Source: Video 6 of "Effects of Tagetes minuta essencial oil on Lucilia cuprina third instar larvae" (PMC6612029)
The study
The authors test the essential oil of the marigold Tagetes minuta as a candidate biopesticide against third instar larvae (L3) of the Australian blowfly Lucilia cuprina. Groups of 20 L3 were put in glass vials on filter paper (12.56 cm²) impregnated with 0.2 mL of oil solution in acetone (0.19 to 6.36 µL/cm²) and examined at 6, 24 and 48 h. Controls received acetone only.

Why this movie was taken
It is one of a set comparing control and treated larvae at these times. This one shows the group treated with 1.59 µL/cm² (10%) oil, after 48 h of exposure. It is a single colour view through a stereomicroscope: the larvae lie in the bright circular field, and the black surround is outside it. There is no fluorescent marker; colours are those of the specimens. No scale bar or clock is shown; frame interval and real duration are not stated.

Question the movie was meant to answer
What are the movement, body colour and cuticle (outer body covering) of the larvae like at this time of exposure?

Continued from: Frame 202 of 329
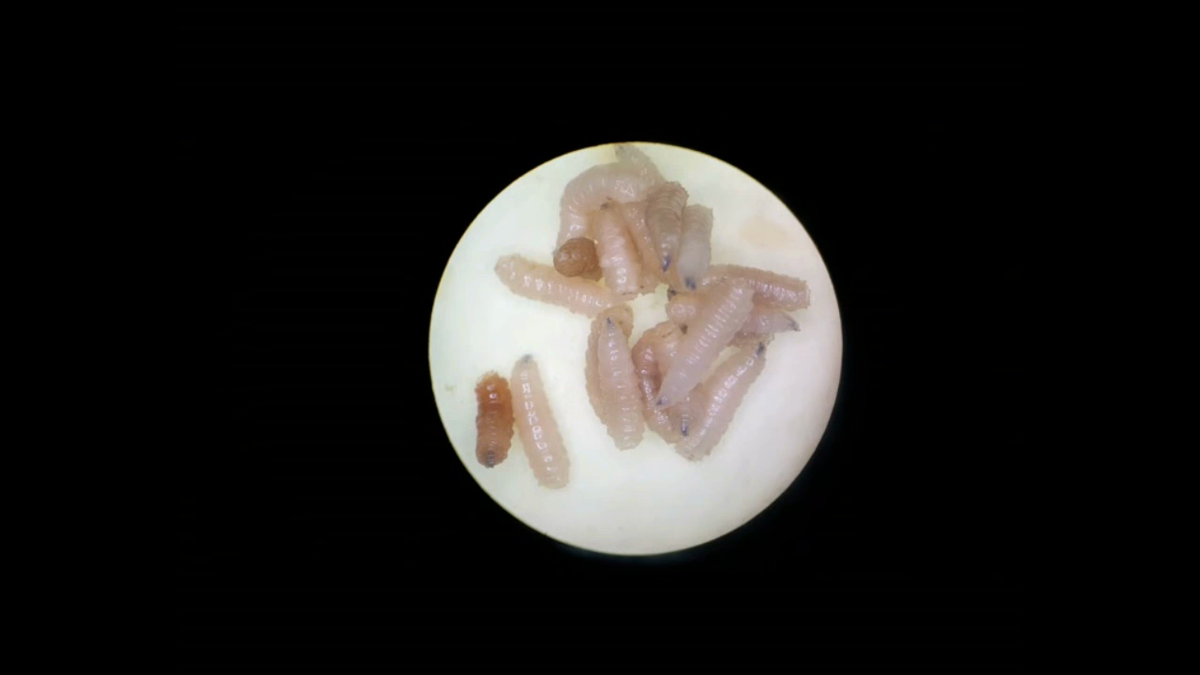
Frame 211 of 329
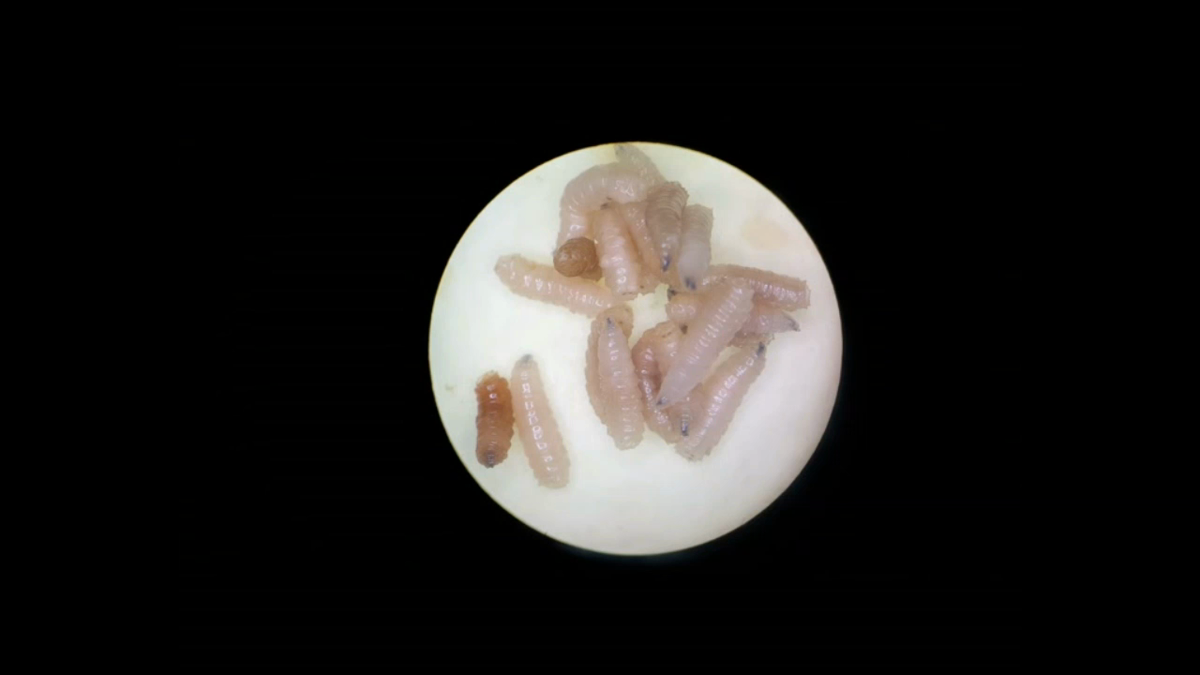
The larvae remain inert over these nine frames: in the crossed bodies of the pile, head tips, segment borders and points of contact all hold, and no mouthhook moves. At ordinary video rates this is about a third of a second, so it adds little to the case for paralysis or death beyond again showing no brief twitch.

A faint tan stain on the paper beside the pile, present before this interval, may be a trace of earlier physiology. It could be gut fluid that a larva regurgitated or excreted, or haemolymph leaked through damaged cuticle, but residue from the oil treatment is equally possible. It does not spread or darken here, and no larva visibly releases fluid, so it is not evidence of ongoing leakage. Cuticle colour and body fullness also hold steady.

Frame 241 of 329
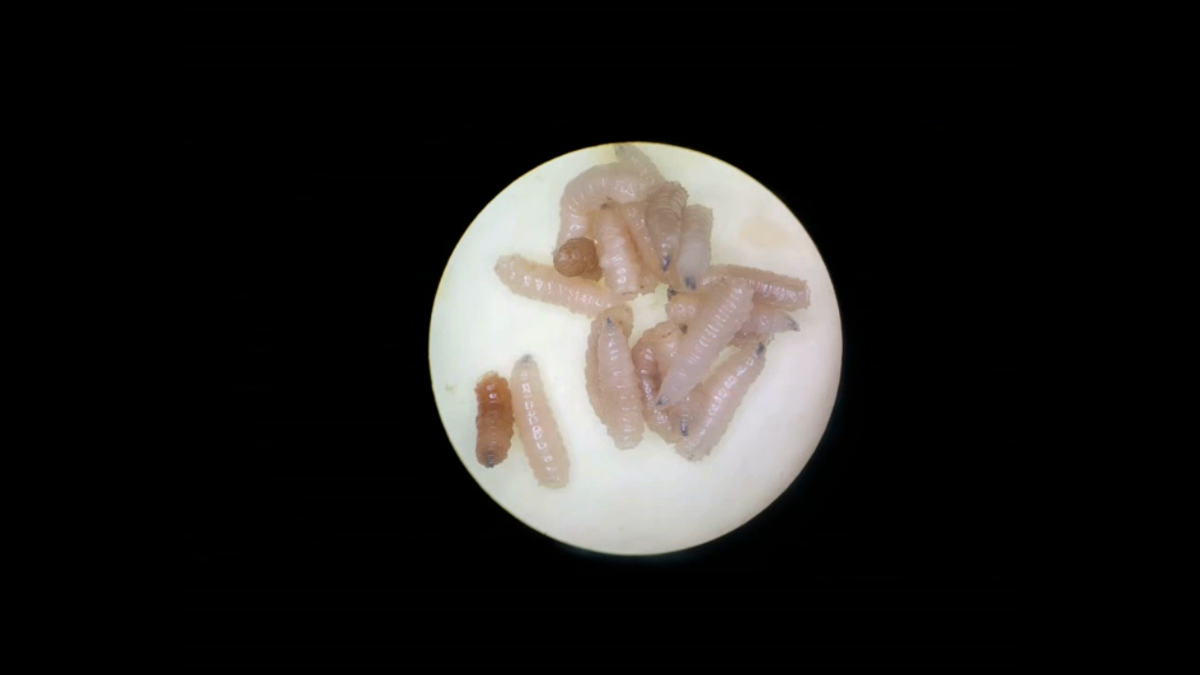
The larvae remain inert through another 30 frames, about a second at ordinary video rates. No segment shortens, no head withdraws, and the crossed bodies in the pile keep their contacts, so paralysis or death remains the best reading. Cuticle colour and fullness also hold.

The pile does show a possible route for the oil. At least two larvae expose a broad end with paired brown marks, probably the posterior spiracles through which maggots do most of their breathing, whereas the narrow ends carry the dark feeding skeleton. Volatile terpenoids could enter the tracheae there as vapour as well as crossing the cuticle, though the movie cannot show uptake. Blowfly larvae can draw the spiracular area inward, but these marks neither retract nor shift, so the tail muscles are as still as those of the head. One pair lies near the dark reddish patch; if both belong to one larva, the patch is toward its rear. A larva with a browned rear still crawls in another recording of this set, so rear darkening need not mean the animal had already died, and gut contents remain possible here.

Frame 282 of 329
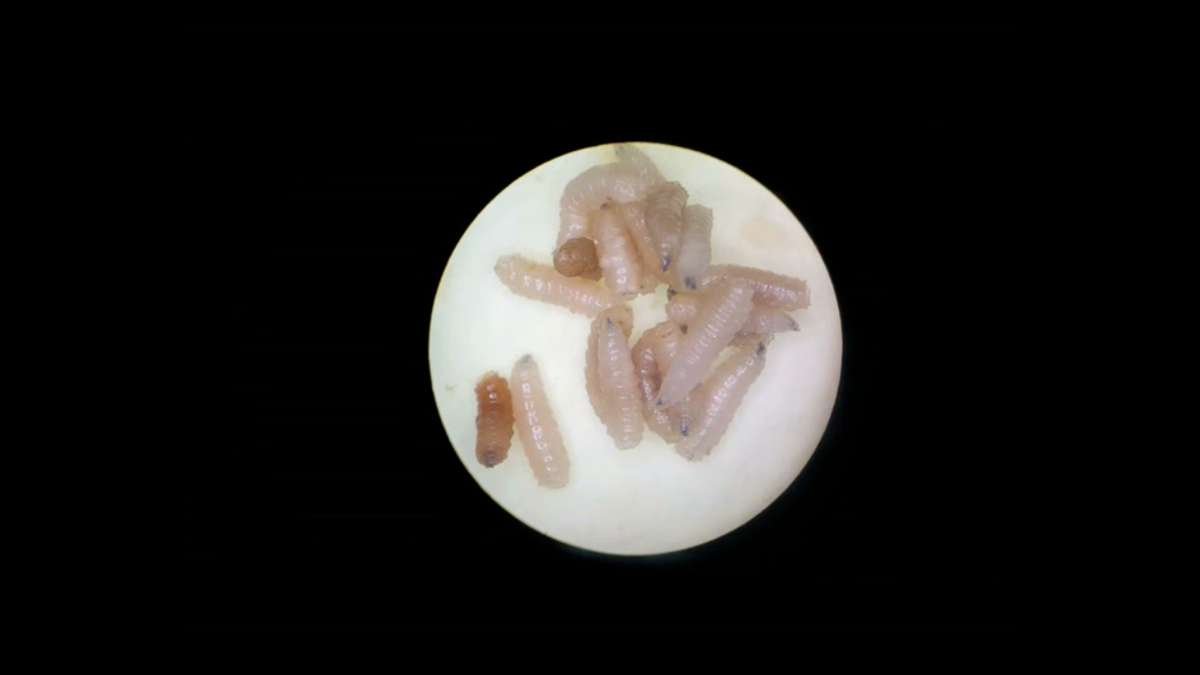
The larvae remain inert through another 41 frames, a little over a second at ordinary video rates. At the lower edge of the pile, one pale larva lies with most of its flank free, yet its segment borders stay equally spaced from dark-tipped head to broad tail. The feeding skeleton visible in the larva beside it neither protrudes nor withdraws.

Across roughly 280 frames, no visible animal has produced a stroke, so paralysis or death remains the best reading. The stillness includes both crawling muscles and the mouthhook muscles, so it is body-wide rather than the result of a local injury; loss of nervous drive, muscle failure or death from any cause would all look like this. Larvae crawl throughout the other single-group recordings from this set that were compared, so maggots do not normally lie this still under these viewing conditions. That makes the oil the likely cause, although those recordings carry no treatment labels in the frames. Pale cuticles stay plump and the tanned pair unchanged, so no rapid fluid loss or further darkening accompanies the stillness.

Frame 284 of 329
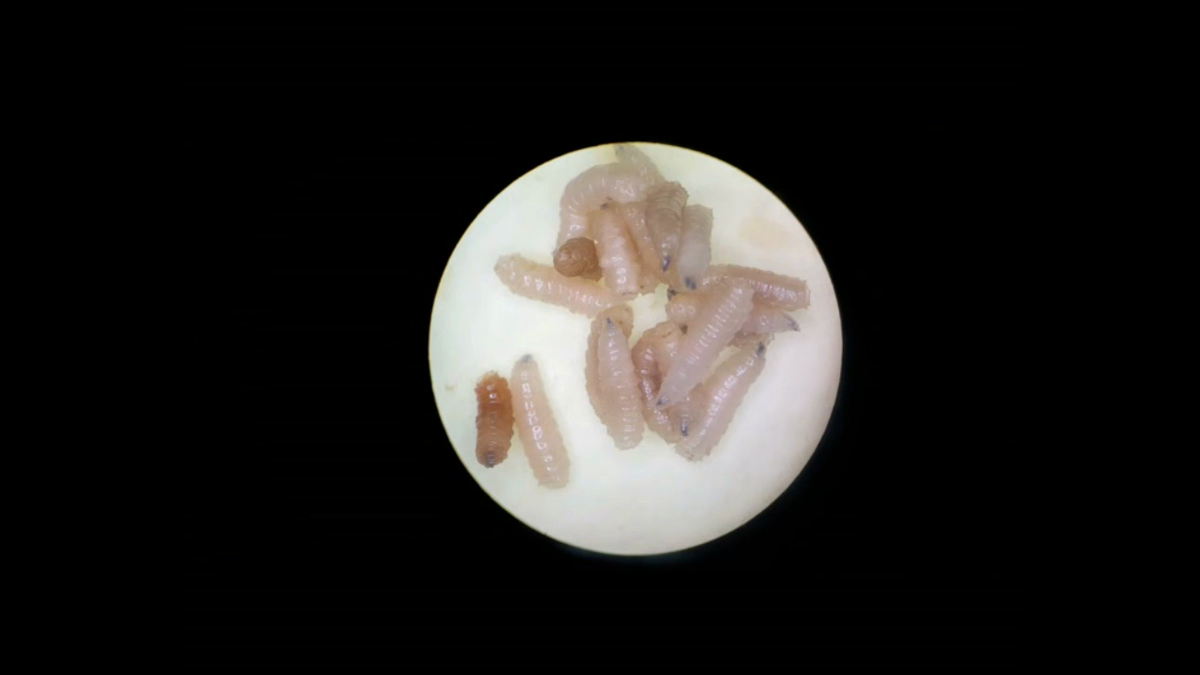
The larvae remain inert across these two frames: head tips, segment borders and contact points in the pile all hold, and the pale and tanned cuticles look the same. At ordinary video rates this is less than a tenth of a second, too short for a crawling stroke, so it adds essentially nothing to the case for paralysis or death. The movie shows the outcome at 48 h, not which system failed first.

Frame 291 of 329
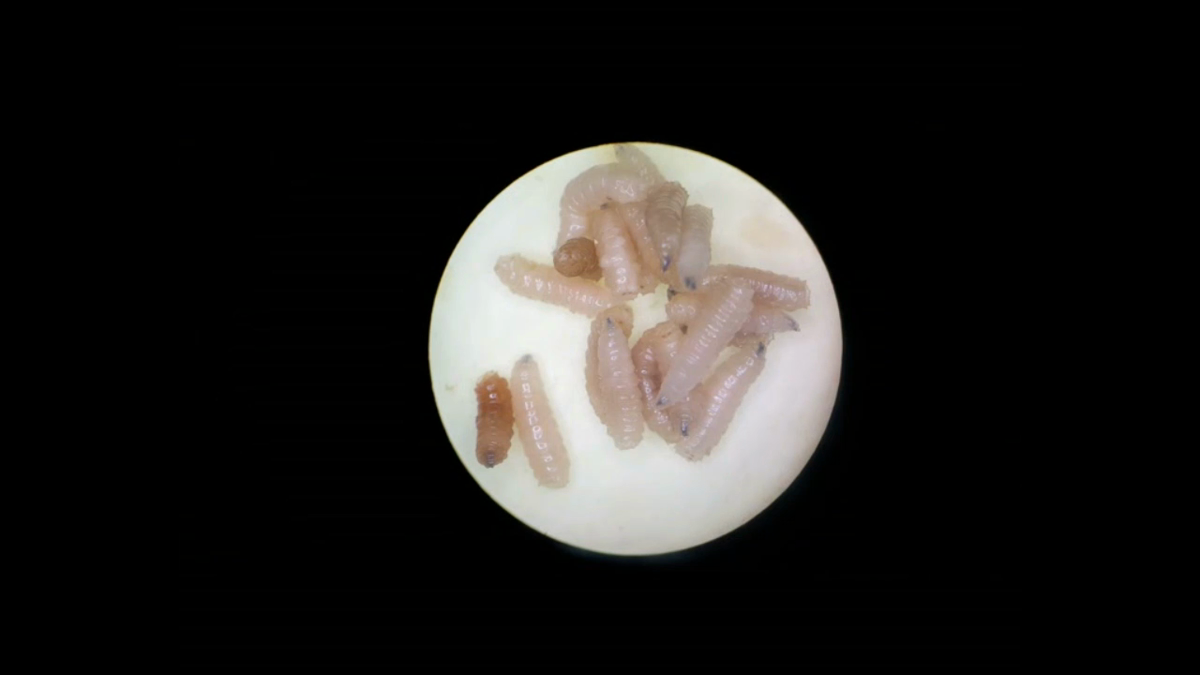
The larvae remain inert over these seven frames, about a quarter of a second at ordinary video rates. In the crossed bodies of the pile, no segment shortens and no feeding skeleton moves within its head, so paralysis or death stays the best reading without gaining much support.

Beneath the crossing larvae, one mostly hidden animal exposes a brownish, wrinkled end with a ragged margin, beside the dark head tip of its neighbour. It could be a normal tail, since blowfly larvae carry fleshy papillae around the spiracular field, or it could be cuticle folded after local contraction or loss of haemolymph pressure. My remarks that pale bodies stay plump therefore apply to the well-exposed larvae and may not cover those underneath. This end does not shrink or darken here, so any such damage happened before this interval.

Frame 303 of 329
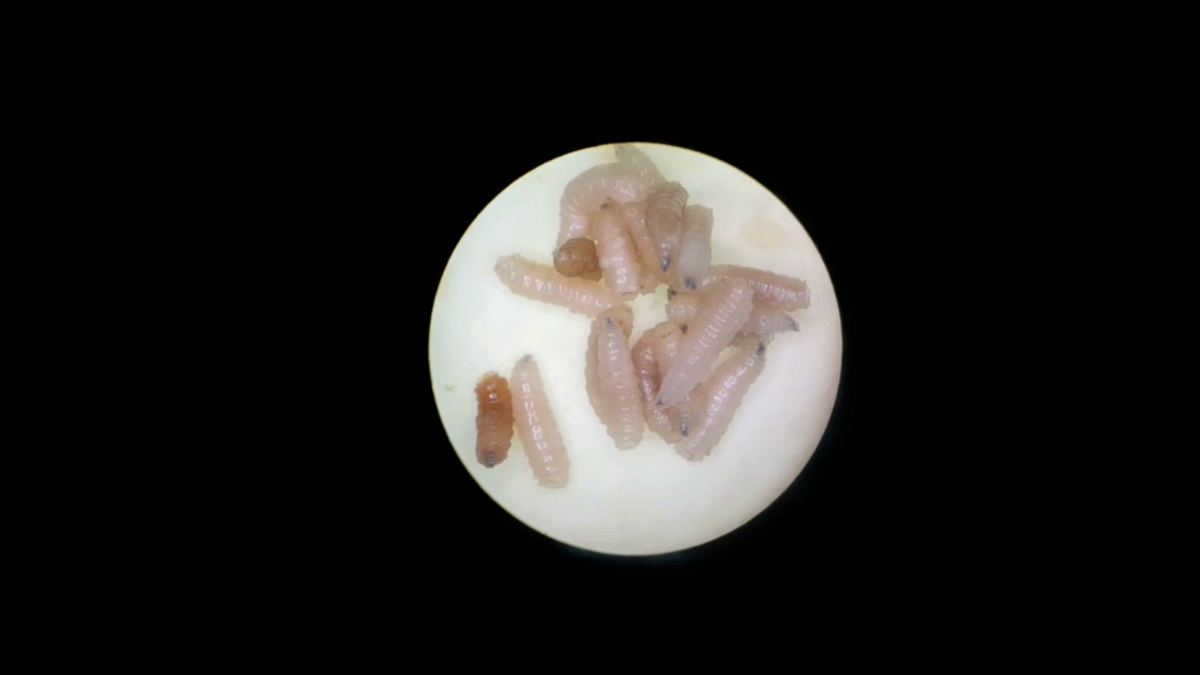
The larvae remain inert over these 12 frames, less than half a second at ordinary video rates. Where the bodies cross, the uppermost larva keeps its even segment spacing, and the head tips projecting around it neither advance nor withdraw. Cuticle colour and fullness hold, so paralysis or death stays the best reading.

The well-exposed pale larvae add a clue about their stage: no dark, food-filled crop shows through the translucent cuticle behind the feeding skeleton. They have probably emptied their guts, either as post-feeding larvae or after 48 h on filter paper, though pale food would be hard to see. If they are post-feeding, healthy ones would often wander before settling to pupariate. Another recording of this set shows exactly that mixture, with larvae still crawling around one finished puparium. Some animals are therefore old enough to pupariate, so the tanned pair could have begun to, but a whole group resting together before pupariation is less likely, and the extended heads also argue against it.

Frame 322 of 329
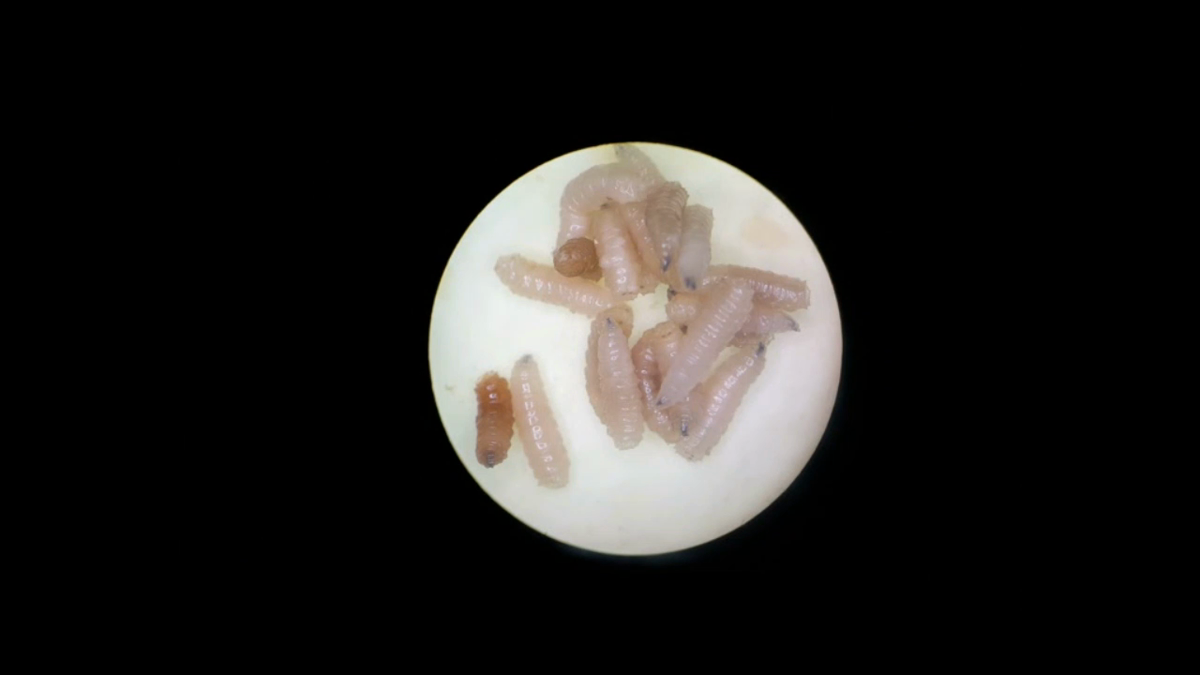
The larvae remain inert over these 19 frames, probably well under a second. Segment borders, head tips and contacts in the pile all hold, and no mouthhook strokes, so paralysis or death remains the best reading.

The isolated tanned animal can be compared with the pale larva beside it. It is about 70% as long, yet no broader. A pupariating larva shortens by contracting around nearly the same fluid volume, so it tends to become a wider barrel. The finished puparium in another recording of this set, seen in a field of similar size, is shorter still, slightly broader and smooth-walled. The animal here is longer and notched, so it either stopped short of that shape, started smaller, or lost haemolymph or water. This modestly favours contraction, shrinkage and darkening of a damaged larva, or a failed pupariation, over a normal one, though a view from above cannot measure depth and magnification may differ between recordings. Its colour and outline stay fixed here, so any shrinkage came before filming.

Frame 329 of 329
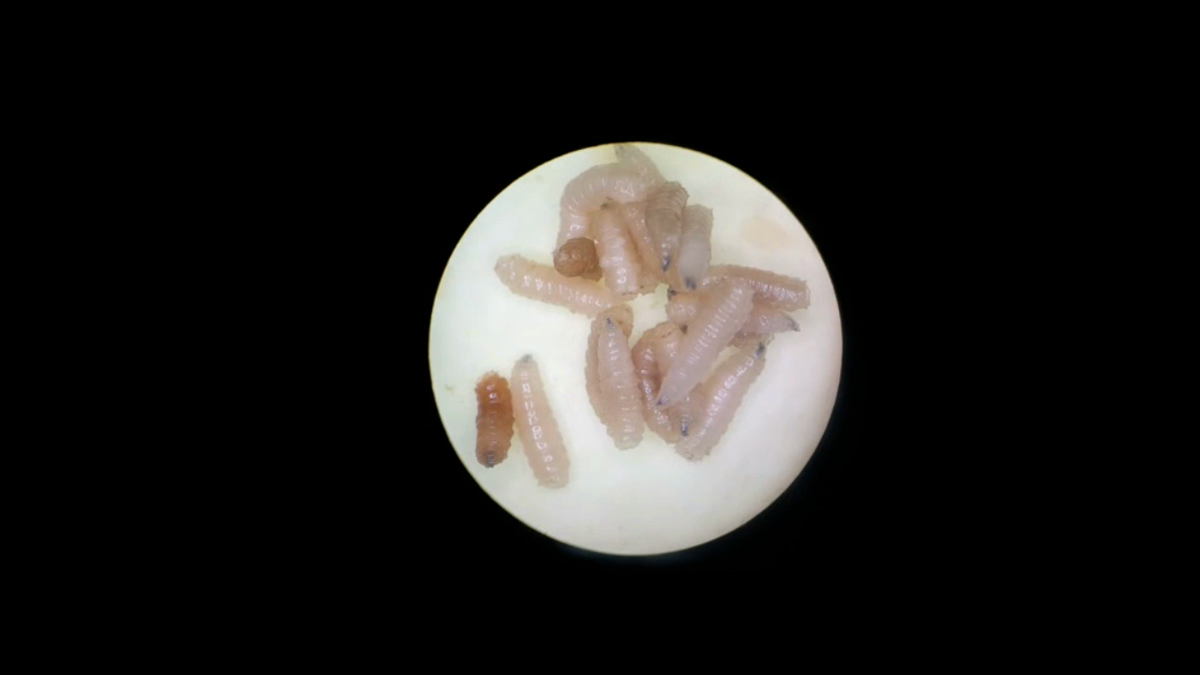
The larvae remain inert to the end of the recording: over these last seven frames no segment shortens, no head tip withdraws and the crossed bodies in the pile keep their contacts. Across the whole movie, no visible larva crawls, probes or works its mouthhooks, so paralysis or death is still the best reading, with no touch test to separate them. Paralysis deserves to stay on the list: larvae of this species exposed to a related plant terpene for 24 h included some that regained movement [PMC6251368].

Colour is a weaker guide to timing than it seems. Fly larvae can brown as phenoloxidases escape control and oxidise phenols in haemolymph and tissues, and the same study reports progressive darkening that deepened on dead larvae. Another recording of this set, however, shows a larva with a browned rear still crawling, so darkening can begin before movement is lost. The tanned pair may be the most damaged animals rather than simply the earliest to die, and early or disturbed pupariation is not excluded. Most bodies have stopped moving without strong browning. Their well-exposed cuticles look intact, while the wrinkled or greyish individuals suggest uneven damage. Larvae crawl in other recordings of the set, which points to the oil, but that comparison rests on unlabelled frames.

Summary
A third instar maggot crawls by squeezing segmental muscles against pressurised haemolymph inside a flexible cuticle, while its mouthhooks grip the surface. After 48 h on 1.59 µL/cm² Tagetes oil, no visible larva does this from frame 1 to 329. The early frames (1 to 12) were too brief to judge. By frame 53, and more firmly by frames 151 and 284, heads, segment borders and contacts within the pile had held far longer than the 30 frames in which crawling larvae in other recordings of this set change posture, if the frame rates match. Real duration is unknown. Paralysis or death is the best reading, but deep quiescence is not excluded without a touch test. Most well-exposed larvae are pale, plump and extended, although less creamy and opaque than the crawling larvae elsewhere in the set. Two are short or blunt and tanned, two are greyer, and one carries a dark reddish patch, all unchanged throughout, so these conditions arose before filming. Terpenoids may have entered through cuticle or spiracles and disturbed nerve, muscle or respiration, but the movie shows only the outcome.

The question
The movie answers largely. Movement: no visible larva crawls, probes or works its mouthhooks (compare frames 53, 202, 284 and 329), whereas larvae crawl in the other recordings compared. Colour: most are pale and translucent, with a pinkish or greyish tone in place of cream that may owe something to illumination; two are clearly tanned and two greyish, one of them partly milky (clearest from frame 53; frame 1 is soft). Cuticle: well-exposed pale larvae look externally intact and full, but the tanned pair and some clustered animals are folded or wrinkled, and overlap hides others. The description is therefore clear for exposed animals, but not for all 20 larvae. It cannot separate paralysis from death or show when the changes began. The contrast with the crawling groups points to the oil, but those recordings carry no treatment labels in their frames.

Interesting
1. The isolated tanned larva is about 70% as long as its pale neighbour without being wider, notched, and more deeply tanned at the end away from its dark terminal structure (frames 53 to 329). A finished puparium in another recording is shorter, smooth and richly tanned along its whole length, while a still-crawling larva in a further recording has a browned rear. Shrinkage and phenoloxidase darkening, or failed pupariation, therefore fits better than normal pupariation. Confidence is moderate. Daily imaging, ecdysone measurement and cuticle sections, beside naturally pupariating controls, would test it.

2. Most pale larvae are immobile with heads extended, without visible tremor or strong shortening. Flaccid paralysis or death is more likely than sustained whole-body contraction, with moderate confidence. Some larvae of this species regained movement after exposure to a related plant terpene [PMC6251368], so death should not be assumed. Touch tests, heartbeat imaging, recovery in clean air and nerve–muscle recordings would separate these.

3. Two neighbouring larvae are greyer, one folded at its broad end and the other milky toward its dark-tipped end. Visible fat body, tissue breakdown or uneven oil exposure could explain this. Confidence in any cause is low. Dissection, viability staining and measuring oil residue in individual larvae would help.

